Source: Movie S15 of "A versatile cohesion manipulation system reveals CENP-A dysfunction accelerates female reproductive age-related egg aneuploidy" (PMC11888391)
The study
The authors engineered mice whose meiotic cohesin subunit REC8 carries an FKBP12F36V-mClover3 tag, so that the small molecule dTAG-13 can target it for degradation. They film chromosomes in live eggs and combine this with TRIM-Away, in which an injected antibody plus TRIM21 targets a chosen protein (here the centromere protein CENP-A) for degradation.

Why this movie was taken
It is one of four conditions (DMSO or dTAG-13, each with control IgG or CENP-A antibody). This one is a metaphase II-arrested REC8-FKBP12F36V-mClover3 mouse egg expressing TRIM21, treated with dTAG-13 and injected with control IgG. Grey is H2B-mScarlet, marking chromatids; no other structure is labelled. Single panel, confocal time-lapse, 6 min between frames, printed clock 0 to 240 min; 0 is the start of imaging, not of drug treatment. dTAG-13 was given before injection (stated as 1.5 h or 3 h in different places) and kept in the medium. Scale bar 10 µm. Whether frames are projections is not stated.

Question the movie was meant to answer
How are the chromatids arranged over time in an egg given dTAG-13 and control IgG, and does this change?

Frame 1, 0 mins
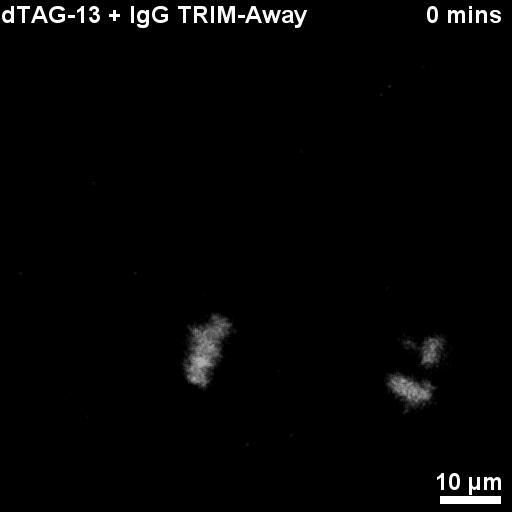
A mouse egg arrested at metaphase II normally holds 20 chromosomes on its spindle, each a pair of sister chromatids joined near the centromere by cohesin containing REC8. Sister kinetochores attach to opposite poles, and cohesion resists their pull, keeping the pairs at the equator until fertilisation triggers anaphase, when separase cleaves REC8. Here dTAG-13 should bring tagged REC8 to an E3 ligase and destroy it without separase, so the experiment asks what chromatids do when that link is removed while the cell cycle stays arrested. Control IgG should leave CENP-A, and so kinetochore assembly, intact, while controlling for injection and TRIM21.

At the start of imaging, the H2B-marked chromatin forms one compact, slightly irregular band about 12 µm long and 5 µm wide, consistent with a metaphase plate seen edge-on. The chromatids have therefore not dispersed widely, even though the drug was added earlier. That could mean enough cohesion remains, or that sisters have separated but still gather near the equator; individual chromatids are not resolved, and REC8 is not shown. The separate clusters roughly 35 µm away are probably first polar body chromosomes, although without a membrane or spindle marker their identity is inferred.

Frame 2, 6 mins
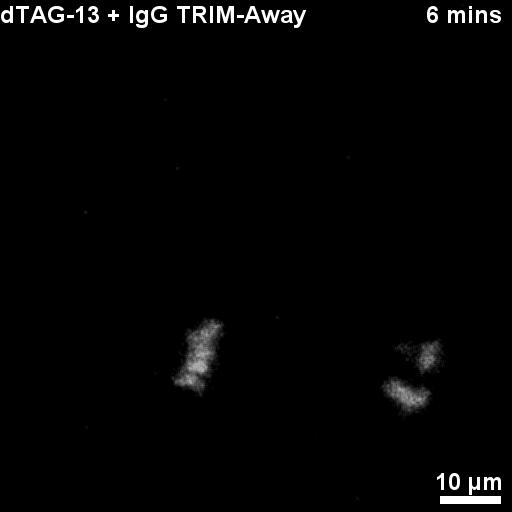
The chromatids remain gathered in a single plate-like band. There is no sign of sisters moving apart as two sets, as they would in anaphase, where 6 minutes would usually be enough to show clear separation. The band and the presumed polar body chromosomes have shifted together by about 1 µm, so this is movement of the whole egg or stage rather than transport on the spindle.

Two local changes go in opposite directions. At one end of the band, a little H2B-marked chromatin now juts about 1 µm further out on the side away from the polar body, with a faint notch beside it. In the other half, a shoulder on the same side has drawn in, so that half narrows by roughly half a micrometre. If the spindle axis runs across the band, the projection could be one or a few chromatids being pulled off the equator, as might happen if cohesion is failing. Ordinary jostling within an intact plate or a slight change in focus would look the same, so it needs to persist or grow before it counts as loss of alignment.

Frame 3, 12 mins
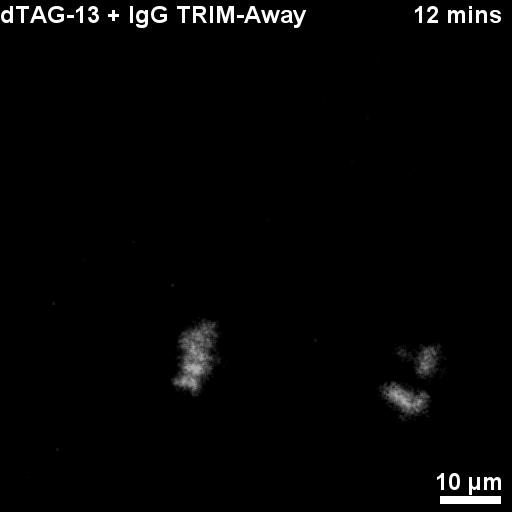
The chromatids still sit together as a single plate about 12 µm long, with no separation into two sets and none clearly detached. The small protrusion at the end of the band has not moved further out. It stands out less because the neighbouring chromatin now lies about 1 µm further toward the same side, and the notch has mostly filled in. This weakens the earlier suggestion that chromatids there were being pulled off the equator.

The half of the band away from that protrusion looks slightly broader and less sharply edged, and it has moved about 1 µm away from the polar body. The presumed polar body chromosomes shifted by a little under 1 µm, mostly along the length of the plate, so much of the change is probably local to the plate. Chromatids could be shifting back and forth along the spindle, as loosened sisters might, but a slight tilt of the plate or change in focus would look similar. Continued broadening would favour weakening cohesion; so far, alignment holds.

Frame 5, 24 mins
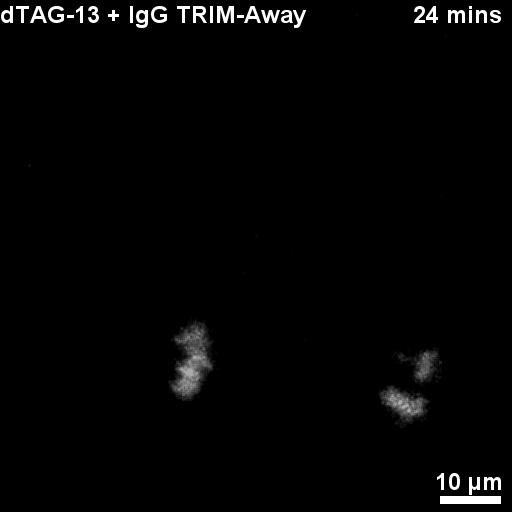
The chromatids are shifting relative to one another within the plate, but they still gather around a common equator. A narrow point of chromatin juts out by almost 1 µm at 18 minutes from the half that looked broader at 12, on the side away from the polar body, and it remains as a blunt projection at 24. It may be the end of one chromatid starting to leave the plate. Beside it, midway along the same side, a notch 1 to 2 µm deep was present by 18 minutes and is clearer now, so it too has outlasted a single frame. On the opposite side chromatin bulges toward the polar body, giving the once fairly straight plate a kink. The half that looked broader has moved only about 1 µm away from the polar body, while the polar body chromosomes moved mainly along the plate's length.

If the spindle axis crosses the band, neighbouring chromatid groups may be moving along it independently, as weakened cohesion could allow. Plate rotation or focus change remains possible. That half has not broadened further, and a faint extension at the opposite end at 18 minutes is gone, so sustained loss of alignment is not evident. No two-set, anaphase-like separation is visible.

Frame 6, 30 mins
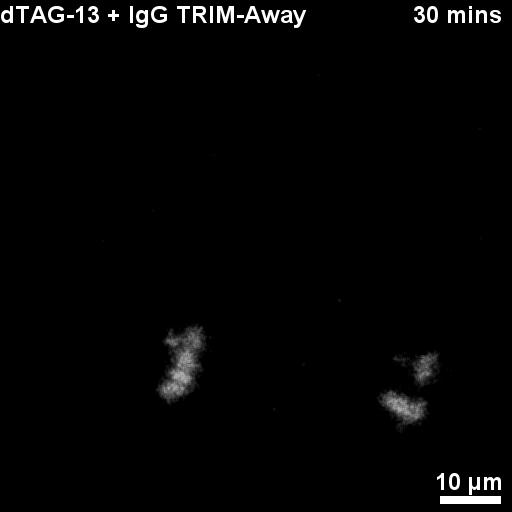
The whole plate is shifting and tilting, probably because the spindle is turning or moving in the egg, while one small group of chromatids starts to stand apart from it. The end nearest the small chromatin cluster's level moved only about 1 µm away from the polar body and the opposite end about 2 µm, while the presumed polar body chromosomes moved by roughly half a micrometre. The midway notch and the bulge toward the polar body have largely smoothed out, so the kink was not lasting misalignment.

At the less-moved end, the blunt projection seen at 24 minutes is now a distinct arm, about 1.5 µm further out on the side away from the polar body and separated from the neighbouring chromatin by a cleft. It outpaced the chromatin beside it, so tilt alone explains it less well. One or a few chromatids may be moving poleward after weakened cohesion, but the arm is still joined to the plate in this view. Most chromatin remains gathered, without anaphase-like separation.

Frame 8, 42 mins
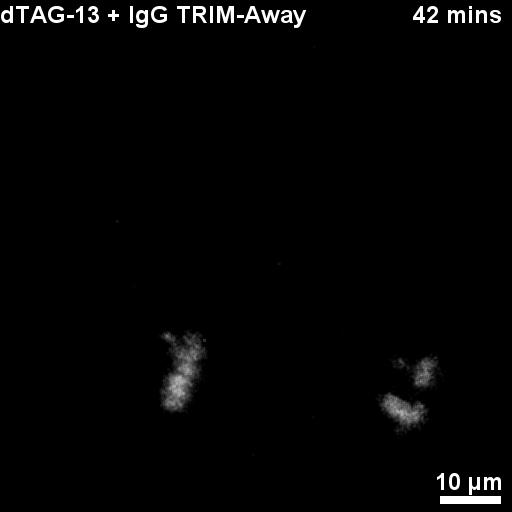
A small piece of chromatin moves away from the plate and then stops, so at least one chromatid or chromosome is probably moving independently of its neighbours. The arm seen at 30 minutes became a fragment about 1.5 µm further out by 36 minutes, joined to the plate by little or no visible signal. By 42 minutes it has shifted back about 1 µm and a thin bridge of chromatin links it to the plate again, but the plate itself moved about half a micrometre the same way, so the real return is small. The presumed polar body chromosomes shifted only about half a micrometre, mostly along the plate's length, so egg drift does not explain the outward step.

A single sister freed by REC8 loss could behave this way, pulled poleward by its kinetochore and pushed back by chromosome-arm forces. A misaligned intact pair, or movement through the focal plane, could look similar. The halt argues against steady poleward movement. The rest of the plate stays about 13 µm long and keeps the tilt it gained by 30 minutes, so most chromatids remain gathered near the equator.

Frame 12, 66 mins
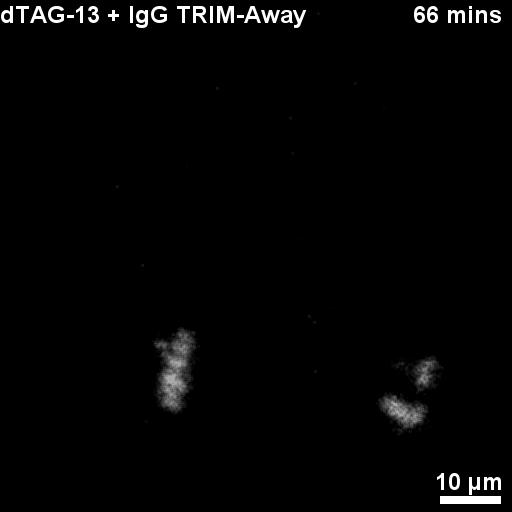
One small piece of chromatin stays off the equator without travelling toward a pole or rejoining the plate. It remains roughly 4 µm from the plate's midline throughout these 24 minutes, while its connection to the plate comes and goes: a thin bridge at 48 minutes, a near gap at 54, then an arm again by 60. Its misalignment therefore persists, but the variable bridge cannot show whether it has a physical link to the plate.

Pulling at its kinetochore may be balanced by outward push on its arms, or its attachments may be repeatedly released. In fly embryos, chromatids separated by artificial cohesin cleavage cycle between attachment and detachment through error correction, but pairs that lose most of their cohesin and stay joined also misalign and oscillate (PMC6168270). A single sister here could do likewise, and so could a weakened but intact pair.

The other half of the plate bulges to both sides at 60 minutes but is compact again at 66, so general scattering is not evident. The plate, still about 13 µm long, has become more upright by several degrees.

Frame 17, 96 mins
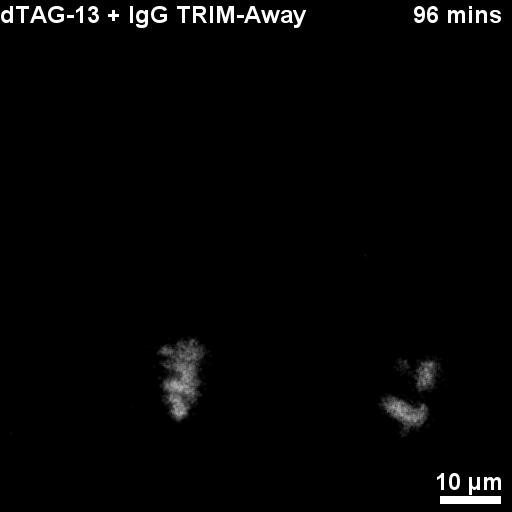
At least one chromatid or chromosome makes a rapid excursion toward a presumed pole, then returns to the plate. The stray piece, about 2.5 µm long, goes from roughly 4 to 7 µm off the plate between 66 and 78 minutes, mostly in the last 6. It is then separated by 3 to 5 µm of unlabelled space, so no visible chromatin bridge tethers it. It drifts back more slowly, at about 1 µm per 6 minutes, and merges with the plate's ragged edge by 96 minutes. At 7 µm it would probably be about halfway to a mouse metaphase II spindle pole.

While isolated, the piece carries about 3% of the H2B signal of plate and piece together. One chromatid of 40 would average 2.5% and a pair 5%, but mouse chromosomes differ about threefold in size and signal may lie out of focus, so a single sister or a small intact pair both fit. Intermittent kinetochore pulling, opposed by outward push on chromosome arms or by reattachment to the other pole, could drive the movement of either.

The plate tilts and straightens again. From 84 minutes it looks broader and more uneven, with clefts at 96. Its chromatids may be aligning less tightly, although rotation in depth could contribute. Most remain gathered, without anaphase-like separation.

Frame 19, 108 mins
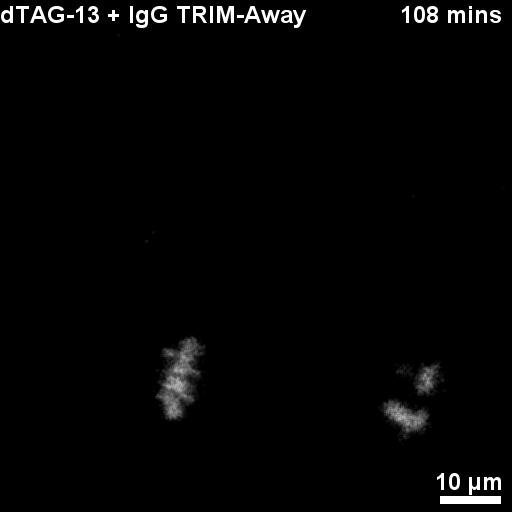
At least one chromatid or chromosome again stands out from the plate, but without another poleward run. By 102 minutes an arm is distinct at the end where the stray piece had returned, and at 108 it is a short stub about 4 µm from the plate's midline. Its tip hardly moves. It becomes visible mainly because chromatin beside it draws in toward the plate, opening a cleft. It is probably the same piece, settled back at its earlier off-equator position, so its merging at 96 minutes was probably not full realignment. Poleward pull and outward push on its arms may again be nearly balanced.

The plate, still about 13 to 14 µm long, has tilted as its opposite end moved roughly 1 µm away from the polar body. Its broadened half is narrower again, which argues against progressive scattering, though stubby projections now mark both sides. These could be chromosome arms or loosely aligned single sisters. Most chromatids remain gathered.

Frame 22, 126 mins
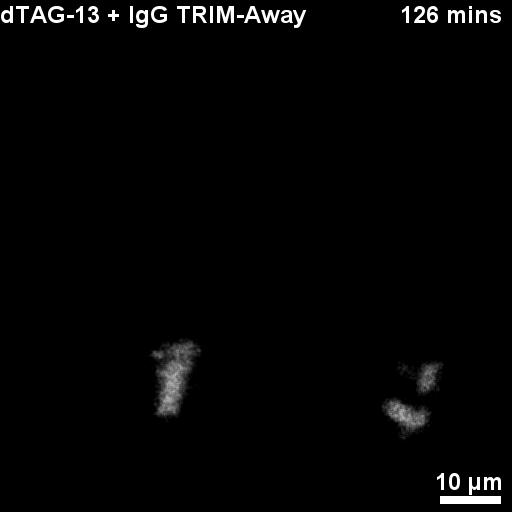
Most chromatids draw back into a tighter, smoother plate, while the stray chromatid or chromosome stays off the equator. The stubby projections seen on both sides at 108 minutes disappear by 120 to 126. The half of the plate away from the stray piece narrows from about 6 to under 5 µm, so those projections were transient, not the start of scattering. Rotation in depth could account for some of this narrowing, but it does show that the chromatids can still regain alignment.

The stray piece ends about 5 µm from the midline, still joined to the plate by a thin arm. Its tip moves nearly 2 µm away from the polar body, mostly in the last 6 minutes, but the neighbouring plate moves about 1 µm the same way, leaving only a small independent drift. Its end of the plate looks wider and dimmer. Chromatids at the spindle's edge probably have fewer microtubules correcting their position, which might explain why misalignment keeps recurring there. No two-set separation appears.

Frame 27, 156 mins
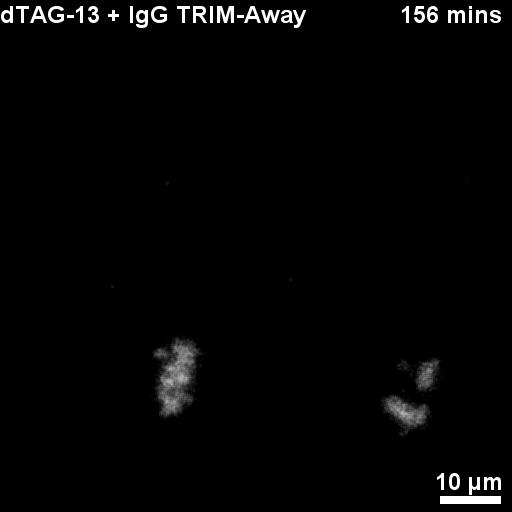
The stray chromatid or chromosome stays held off the equator, about 4 to 5 µm from the plate's midline, while the plate moves relative to it. By 138 minutes the plate has tilted, swinging its nearby end roughly 1 µm toward the polar body, and about 2 µm of unlabelled space isolates the piece. As the plate straightens, the bridge returns by 144 and the piece is a blunt stub again at 156. The piece itself barely moves, so this gap does not mark another poleward run. Its kinetochore pull and arm push probably remain nearly balanced, whether it is a single sister or an intact pair.

From 150 minutes the plate loses its tighter packing: the half away from the stray piece widens from under 5 to about 6 µm, with clefts and a small projection toward the polar body at 156. Chromatids may again be shifting along the spindle, as weakened cohesion could allow, although rotation in depth could contribute. The tightening at 126 was therefore temporary, but most chromatids still gather at the equator.

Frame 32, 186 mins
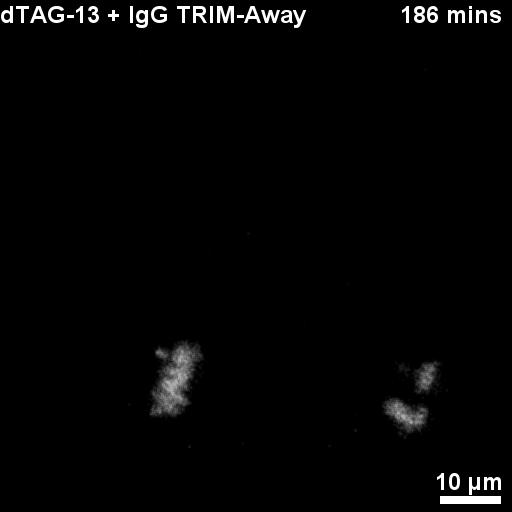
The stray chromatid or chromosome makes another poleward excursion and returns, so its off-equator position is still dynamic. After lying close to the plate at 162 minutes, its tip moves out about 2.5 µm by 174, reaching roughly 6 µm from the midline with about 2 µm of unlabelled space behind it. By 180 it has come back more than 1 µm, and at 186 a thin bridge links it to the plate, about 4 µm from the midline. The presumed polar body chromosomes barely move, and plate tilting explains only part of the gap.

This run is shorter than the one at 78 minutes, and its first step back, about 1 µm in 6 minutes, is no faster. Release or switching of kinetochore attachments, plus arm push, probably reverses each poleward run. A freed sister fits, but a mono-oriented pair is not excluded.

The plate tilts several degrees further. Its clefts smooth out by 168, but at 174 and 180 the end away from the stray piece becomes dimmer and uneven, with a short spur on the side away from the polar body. A small projection toward the polar body at 180 is gone by 186. The wider half stays near 6 µm across, so loosening is local and has not progressed; most chromatids remain gathered.

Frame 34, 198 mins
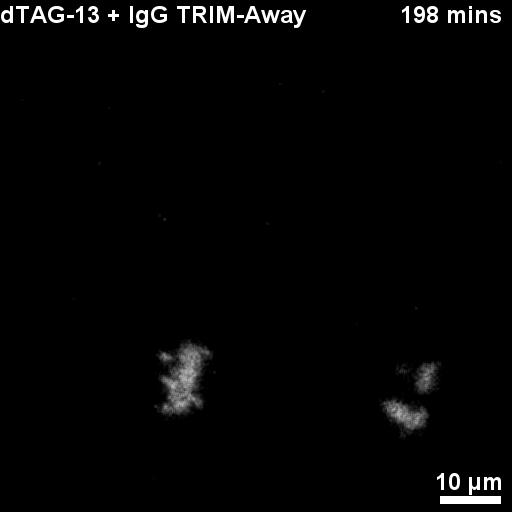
Several chromatids or chromosome arms now project from both sides of the plate, so misalignment is no longer confined to the stray piece. The plate is fairly smooth at 192 minutes. By 198, one blunt arm stands out by 1 to 2 µm midway along the side away from the polar body, the end away from the stray piece flares to about 6.5 µm with short projections on both sides, and a small one at the stray piece's own end points toward the polar body. Freed sisters pulled to either pole could do this, as could arms of intact pairs seen from a new angle. Similar projections at 108 minutes later receded, so these need to persist before they count as scattering.

The stray piece stays about 4 µm from the midline. It is joined to the plate at 192 and nearly separated at 198.

The whole plate also moves about 1.5 µm toward the polar body, whose chromosomes stay still, and the end away from the stray piece moves slightly further, so the plate becomes a few degrees more upright. The spindle is probably shifting and turning in the egg, and rotation in depth may help expose the projections. Most chromatids still gather at the equator.

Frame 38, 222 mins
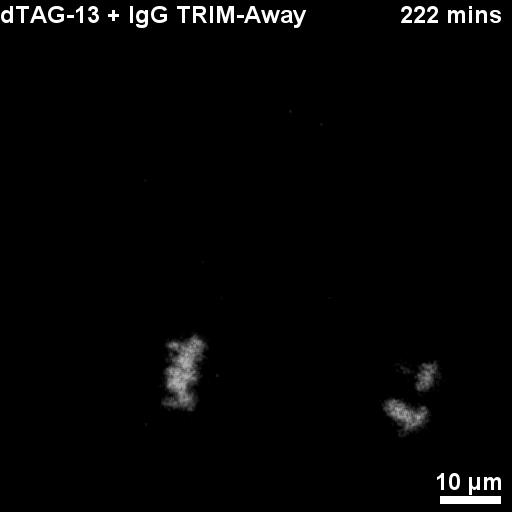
The chromatids tighten their alignment again, so the projections seen on both sides at 198 minutes did not begin lasting scattering. They persist at 204, when the plate also tilts and its half away from the stray piece measures about 7 µm across. By 210 most have drawn in, and by 222 that half is about 5 µm wide with only a short spur left at its end. The presumed polar body chromosomes barely move, though rotation in depth could contribute to the narrowing.

The stray chromatid or chromosome follows the same pattern. It lies nearly 5 µm off the midline at 204, almost detached, approaches by 210, and is indistinguishable from the plate at 216. At 222 a stub reappears about 3 µm out, probably the same piece, so its return was incomplete or brief. Kinetochore pulling, attachment release and arm push probably keep remaking these positions. Freed sisters or poorly aligned pairs could both behave this way, still without anaphase-like separation.

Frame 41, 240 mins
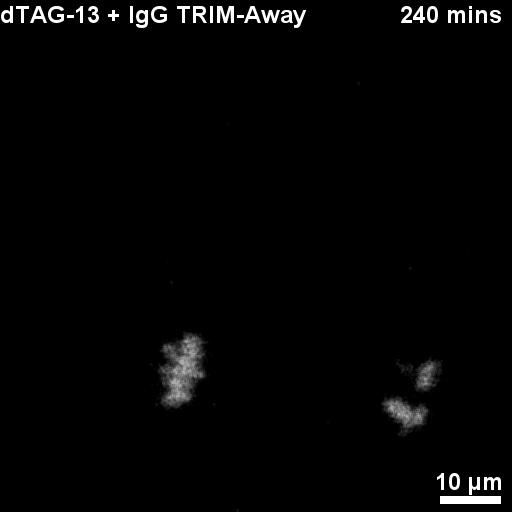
The chromatids end the four hours as they spent most of it, gathered near one equator but repeatedly shifting. By 228 minutes the stray piece has merged with the plate, which looks smooth and about 6 µm across. Small projections return at 234, and by 240 a lobe, probably the same piece, stands 3 to 4 µm off the midline behind a cleft. The mid-plate also bulges to both sides, reaching about 7 µm across, while the presumed polar body chromosomes barely move. Slight rotation in depth could add to this.

No two-set, anaphase-like separation appeared at any time. In earlier mouse metaphase II work, partial REC8 degradation separated sisters gradually, yet most stayed near the equator for 3 hours and many strays realigned, helped by F-actin; fuller degradation scattered them through the spindle (PMC9858517). The pattern here could therefore mean enough cohesion survives, or that freed sisters are held near the equator by kinetochore attachments, arm push and actin. H2B alone cannot distinguish these. The companion egg given DMSO and control IgG loosens at least as much and also sheds a piece briefly, so this amount of shifting is not evidence of REC8 loss.

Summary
In a metaphase II egg, kinetochores pull sister chromatids toward opposite poles while REC8 cohesin resists, holding each pair at the equator. dTAG-13 should remove that link without separase, and control IgG should leave CENP-A intact.

Throughout 0 to 240 minutes, most H2B-marked chromatin stayed in one plate, about 12 to 14 µm long. At least one chromatid or chromosome left it repeatedly. It first showed as a point at 18 minutes, formed an arm at 30, was nearly detached at 36, reached roughly 7 µm off the midline at 78 and merged with the plate's edge by 96. It ran out again at 174 and returned by 186, then stood off once more at 240, if this is the same piece. The plate loosened around 96, 156, 198 to 204 and 240 minutes, tightening in between. Kinetochore pull, attachment release, outward push on chromosome arms and perhaps actin probably balance to give this pattern, but none was imaged. No anaphase-like separation into two sets appeared.

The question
The movie answers this partly. It shows that most chromatids remain gathered at a presumed equator for four hours (0, 30, 96, 186 and 240 minutes). The arrangement changes, but reversibly: a compact band about 5 µm wide at 0 becomes more uneven, reaching about 7 µm at 204 and 240, yet tightens at 126 and 222. One piece leaves and returns, most clearly at 78, 96, 174 and 186.

The movie does not show whether sisters have separated, because individual chromatids are unresolved and REC8, kinetochores and spindle are unlabelled. Nor can the movements be credited to dTAG-13. The companion egg given DMSO and control IgG loosens more, to about 9 µm, with one detached piece at 228 minutes, and a DMSO egg without injection has pieces several micrometres off its plate that return. By contrast, the companion egg given dTAG-13 and CENP-A antibody scatters several pieces to both sides, 10 to 17 µm off, from about 150 minutes, and an egg given dTAG-13 alone also scatters. This egg therefore resembles the DMSO eggs more than either of those. Each condition is one example, and the dTAG-13-alone egg shows that intact CENP-A need not prevent scattering, so more eggs are needed.

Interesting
1. The clear excursions all occur at one end of the plate and on the side away from the presumed polar body. The piece carries about 3% of the chromatin signal, which fits one sister or a small pair. One persistently mono-oriented chromatid or pair could explain the recurrence, or that spindle edge may correct attachments poorly. Recurrence is clear; its being one piece is only probable. Centromere and microtubule labelling with 3D tracking would count sisters and show attachments.

2. The plate loosens and tightens repeatedly rather than scattering progressively. In earlier mouse eggs with partial REC8 loss, most sisters stayed near the equator and about 62% of strays realigned, half as many without F-actin (PMC9858517). The same could happen here, although an intact plate rotating in depth could mimic it and the DMSO egg behaves similarly. Confidence is moderate for the loosening and low for a cohesin cause. Full 3D stacks with spindle poles and REC8 measured in the same egg, with and without actin disruption, would test it.

3. Between 0 and 30 minutes the plate moves roughly 3 µm away from the presumed polar body chromosomes, is about 5 µm further than at the start by 132, and is back to about 2.5 µm further by 204. The spindle may be repositioning in the cytoplasm, or the polar body may be shifting. The in-plane change is fairly certain, the cause is not. Imaging spindle, cortex and actin, with actin disruption, would help.

